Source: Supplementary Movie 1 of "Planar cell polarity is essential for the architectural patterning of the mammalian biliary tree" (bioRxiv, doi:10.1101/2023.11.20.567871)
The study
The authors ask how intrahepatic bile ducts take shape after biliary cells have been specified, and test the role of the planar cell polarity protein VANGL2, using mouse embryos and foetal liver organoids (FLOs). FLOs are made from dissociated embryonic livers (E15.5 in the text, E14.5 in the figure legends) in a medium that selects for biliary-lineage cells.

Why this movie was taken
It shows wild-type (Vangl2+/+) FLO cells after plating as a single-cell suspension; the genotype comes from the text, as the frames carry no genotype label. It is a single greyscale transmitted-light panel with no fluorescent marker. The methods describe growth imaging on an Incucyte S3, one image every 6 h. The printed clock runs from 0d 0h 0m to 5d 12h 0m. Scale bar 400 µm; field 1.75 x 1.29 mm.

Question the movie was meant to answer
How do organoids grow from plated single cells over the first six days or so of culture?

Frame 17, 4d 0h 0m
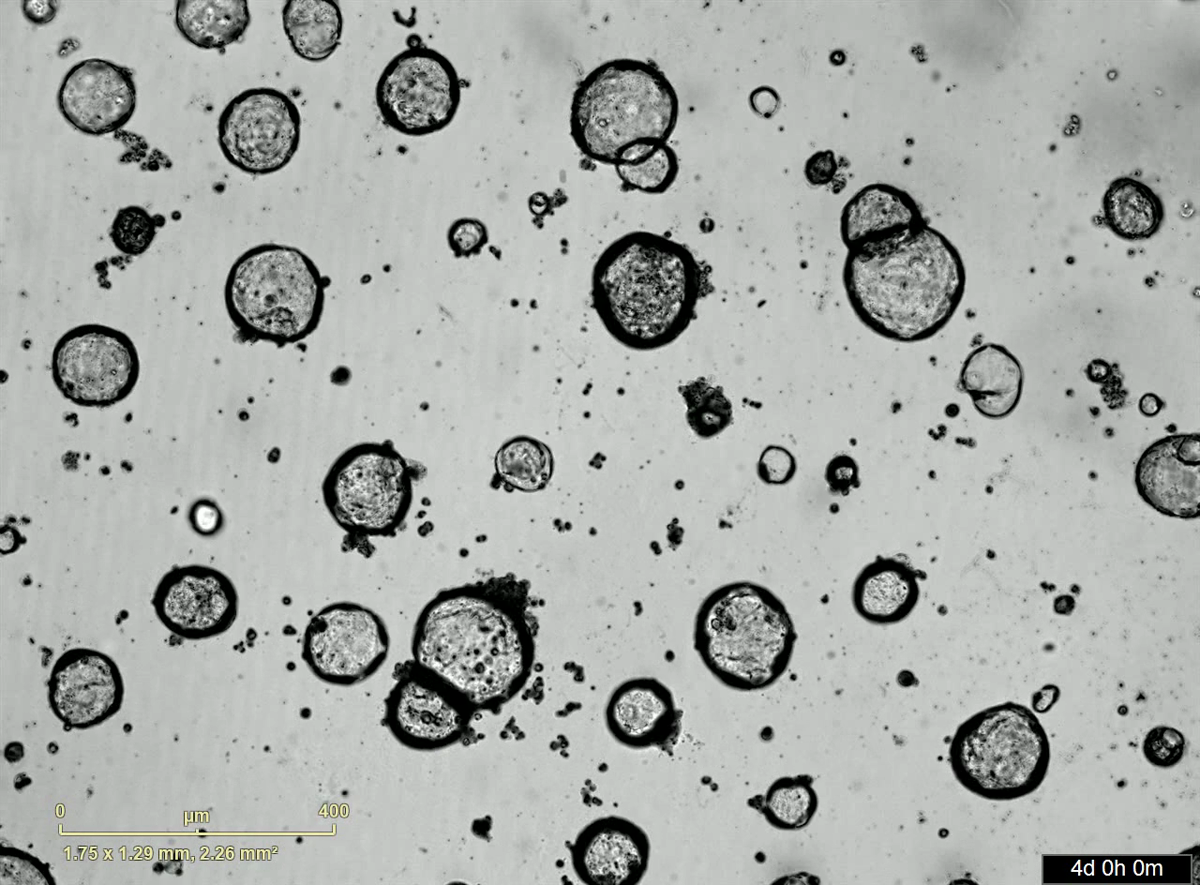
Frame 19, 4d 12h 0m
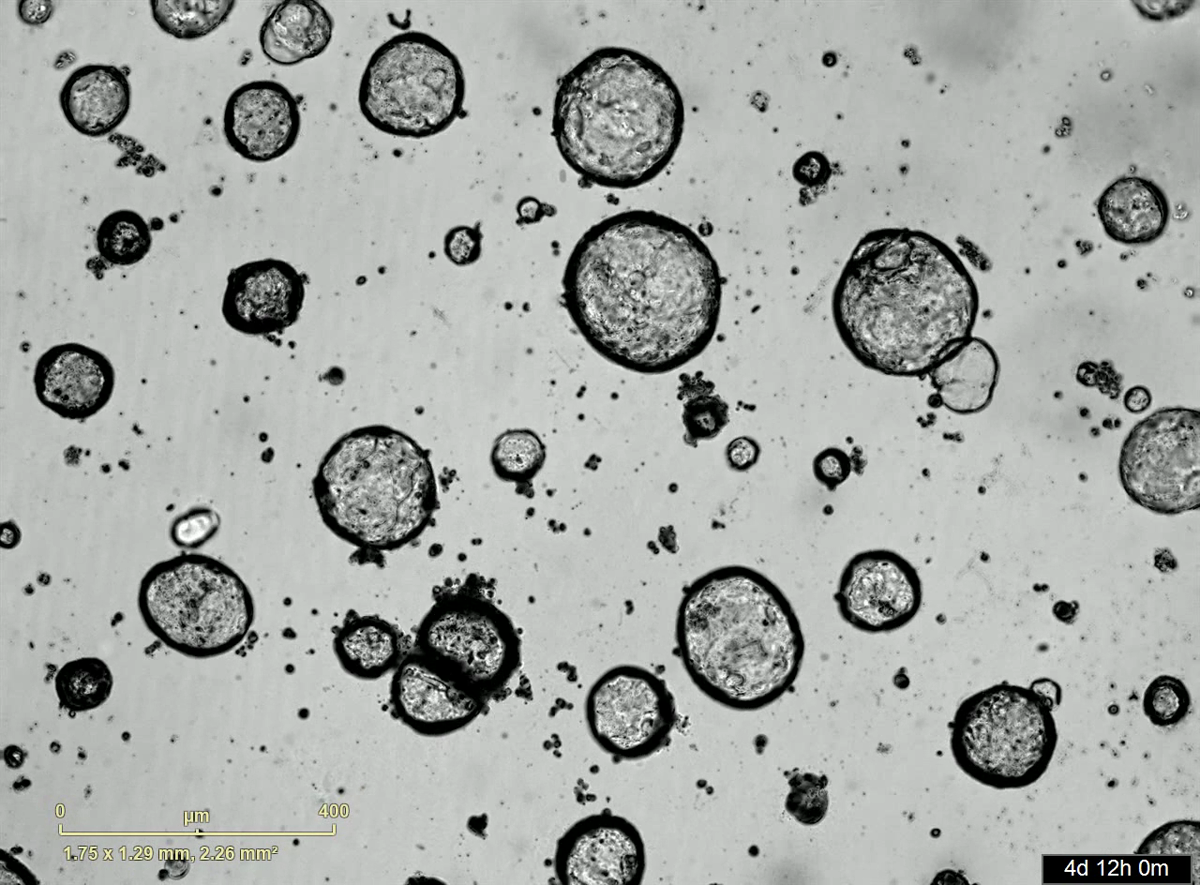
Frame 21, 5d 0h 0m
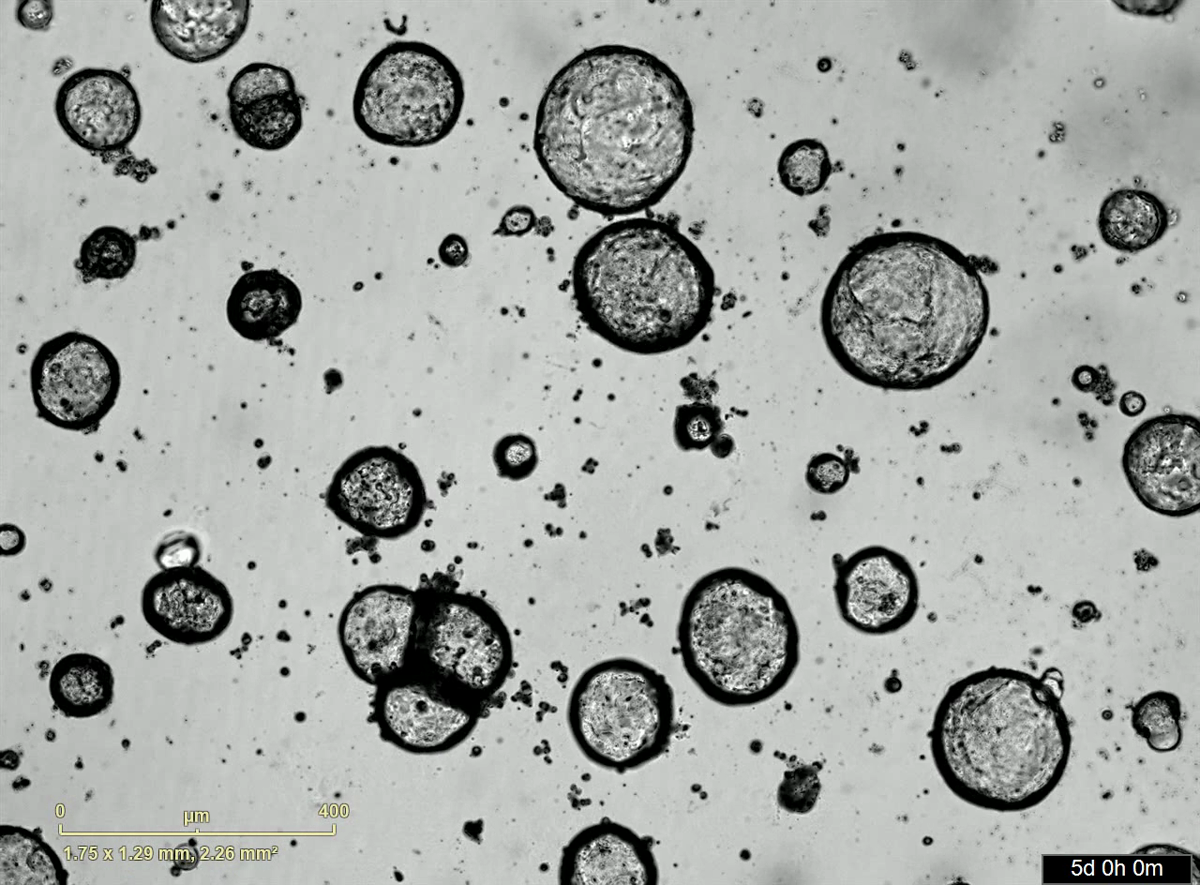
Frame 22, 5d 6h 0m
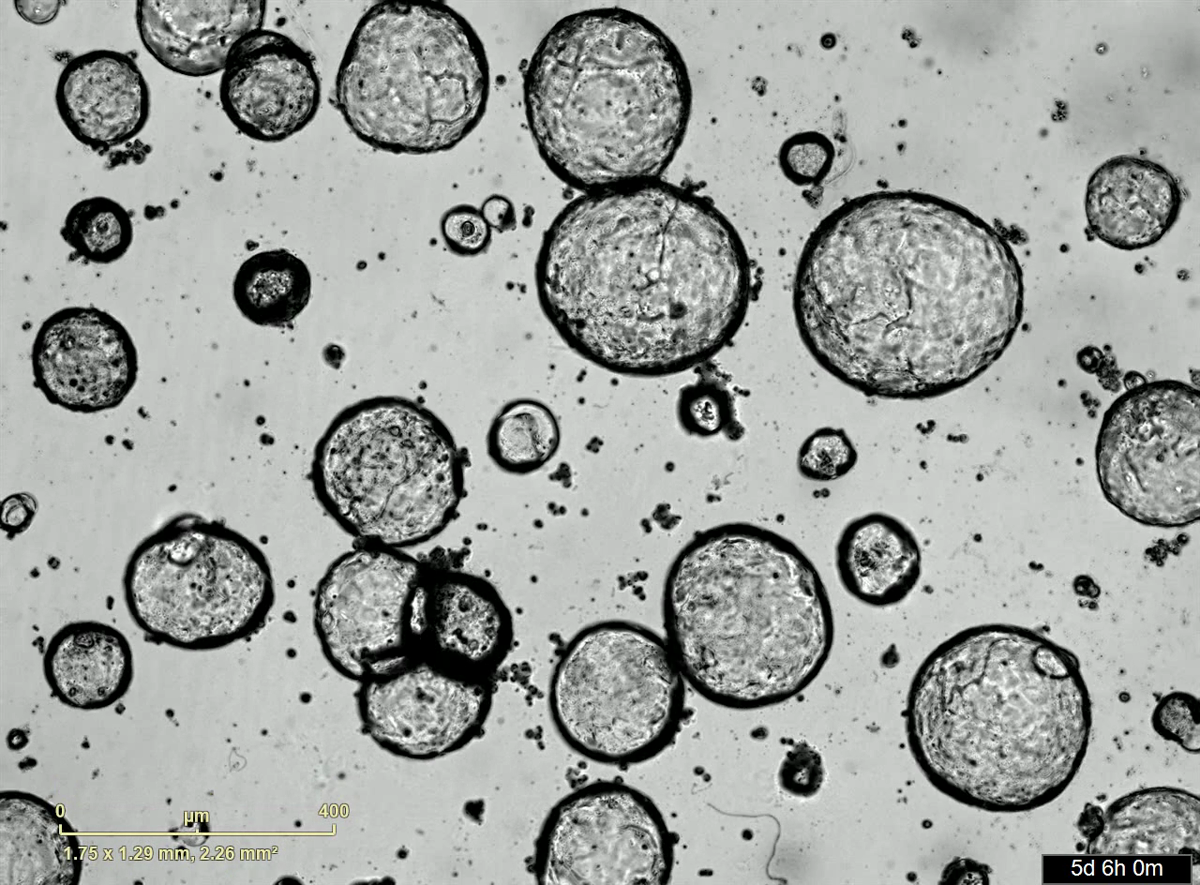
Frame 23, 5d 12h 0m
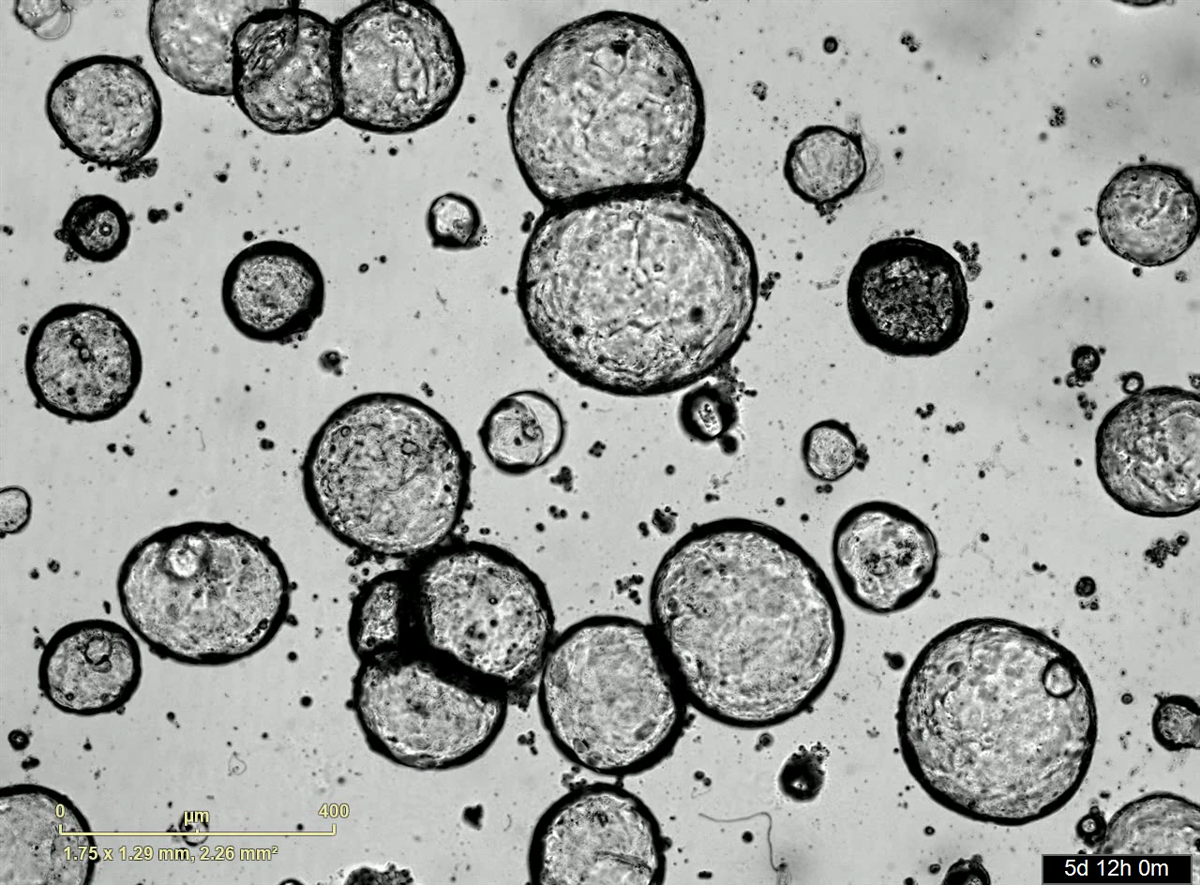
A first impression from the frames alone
Near-synchronous swelling on day 5 after days of out-of-step filling. The earlier notes found gains in 15 of 17 separately followed cysts between 5d 0h and 5d 6h, with a median volume rise of about 2.2-fold. Gains then slowed. Small stationary cells keep their spacing, so a magnification change is excluded and a focus shift is unlikely to explain it. Known: biliary epithelium moves fluid in response to osmolarity and cAMP. Inference: a feed, a temperature or osmotic step, or a secreted signal shared between organoids. If it is feeding, it is an unplanned swelling assay. If not, it suggests communication between organoids.

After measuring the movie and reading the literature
Bile-duct organoids swell together on day five
After days of filling and collapsing out of step, 17 of 19 followed hollow bile-duct organoids swelled in the same six hours and 11 at least doubled in volume; a change of medium is the likeliest trigger, but none is recorded.

First, what is missing: the paper passages I read give no feeding time, there is no second movie, and no drug or mock change can be tested. The swelling is seen; its cause is inferred.

Biliary organoids are hollow balls of epithelium that pump fluid inward. For days each cyst here filled and deflated on its own schedule: in ten intervals before day 5, 62% of 253 cyst-intervals rose, with no common movement. Then, between 5d 0h and 5d 6h, 17 of 19 matched objects gained more than 10% and 11 at least doubled; the median volume ratio, inferred from projected area, was 2.19. Dropping clumps, a cluster and one doubtful match leaves 13 of 14 single cysts rising and none falling. Resampling ordinary intervals never reproduced the median. Segmentation threshold, magnification and focus do not explain it, although a slight focus change is present.

What set it off? In the same interval a new fibre lies in the field and the field jumps 21 px. The mutant average in Fig. 5D steps at the same clock time and then goes flat, which favours a plate-wide cause over a signal passed within one well. The medium holds 10 uM forskolin, and such drug makes biliary organoids swell. I put handling, most likely a medium change, at about 70%, and a renewed forskolin or growth-factor drive at about 45%.

Several measurements go against a confident reading. A fibre also arrived in frame 9, and field jumps occurred at frames 5, 10 and 13, all without a comparable swelling. Debris turnover looked supportive but failed when split by distance from cysts: 0 of 8 strong far spots were lost. The wild-type step in Fig. 5D could come from this well alone. The mutant step is small beside its error bars. An intrinsic day-5 transition remains possible (about 15%).

Nearest known work is PMC7736890: cholangiocyte organoids swell within two hours of forskolin, and are fed every three days with medium containing it. PMC7903752 saw cycling but no synchrony. What is left as new is one field-wide swelling over independent cycles, a new case of a known behaviour.

The useful consequence is for Fig. 5D, which the paper reads as slower merging in mutants. On my digitisation the genotype gap grows from about 168,000 to 256,000 area units in the 12 h after 120 h, so part of the late gap may be lumen filling. The decisive check is the feeding log, then imaging every few minutes through mock, osmolarity-matched and forskolin-free medium changes in both genotypes.

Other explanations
1. Osmotic (diluting evaporated medium), temperature or CO2 step at the same handling event: fits the same evidence; continued filling for a further 6 h (median 1.36) argues against a brief passive step. About 25% (inside the 70%).
2. Intrinsic day-5 transition without handling: would also act in both genotypes at one clock time, so Fig. 5D does not exclude it; the fibre and field jump would be coincidence. About 15%.
3. Signal shared between organoids in one well: does not predict the mutant wells stepping at the same time, but was not tested directly. About 8%.
4. Magnification, focus or segmentation artefact: scale unchanged, threshold-independent, neighbours come into contact; a slight focus change is real. About 2%.
5. Fusion, the paper's growth mechanism: the jump is in singly followed cysts, 13 of 14. About 2%.
6. Chance coincidence of independent cycles: resampling never matched it. Under 1%.

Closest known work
Nearest: PMC7736890 (passages opened). Human cholangiocyte organoids swell with 5 uM forskolin within 120 min; their growth medium holds 10 uM forskolin and is refreshed every 3 days. Same: biliary cysts, drug, refeeding practice. Differs: acute assay, human tissue, no field-wide swelling at feeding in the passages read.
PMC9171199 (passages opened): human gallbladder organoids swell about 10% in 1 h with 10 uM forskolin; full swelling needs chloride. Smaller and shorter.
PMC7903752 (passages opened): pancreas and cholangiocarcinoma organoids inflate and collapse; medium exchanged every 48 h; no synchronised oscillation within a culture. Same: out-of-step cycles. Differs: no synchronous event.
PMC10937908 (not opened, abstract seen): lumen size as a readout of fluid transport.
Left as new: one field-wide swelling in mouse foetal biliary cysts, seen once, superimposed on independent cycles. Eight searches found no report of it.

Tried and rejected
Debris turnover as proof of handling: withdrawn after the distance-split test. Raw spot count rise in frame 22 (952 to 1315): mostly inside cysts; free spots went 395 to 350. A second feed 72 h earlier: a field move and lower image correlation at frames 9 to 10, but the fibre predates it and the swelling is not convincing. Rebound from collapse: 11 of 12 that had just grown also rose, and 7 of 7 that had shrunk rose, so rebound alone is not the cause. Image-wide phase correlation was replaced by debris matching.

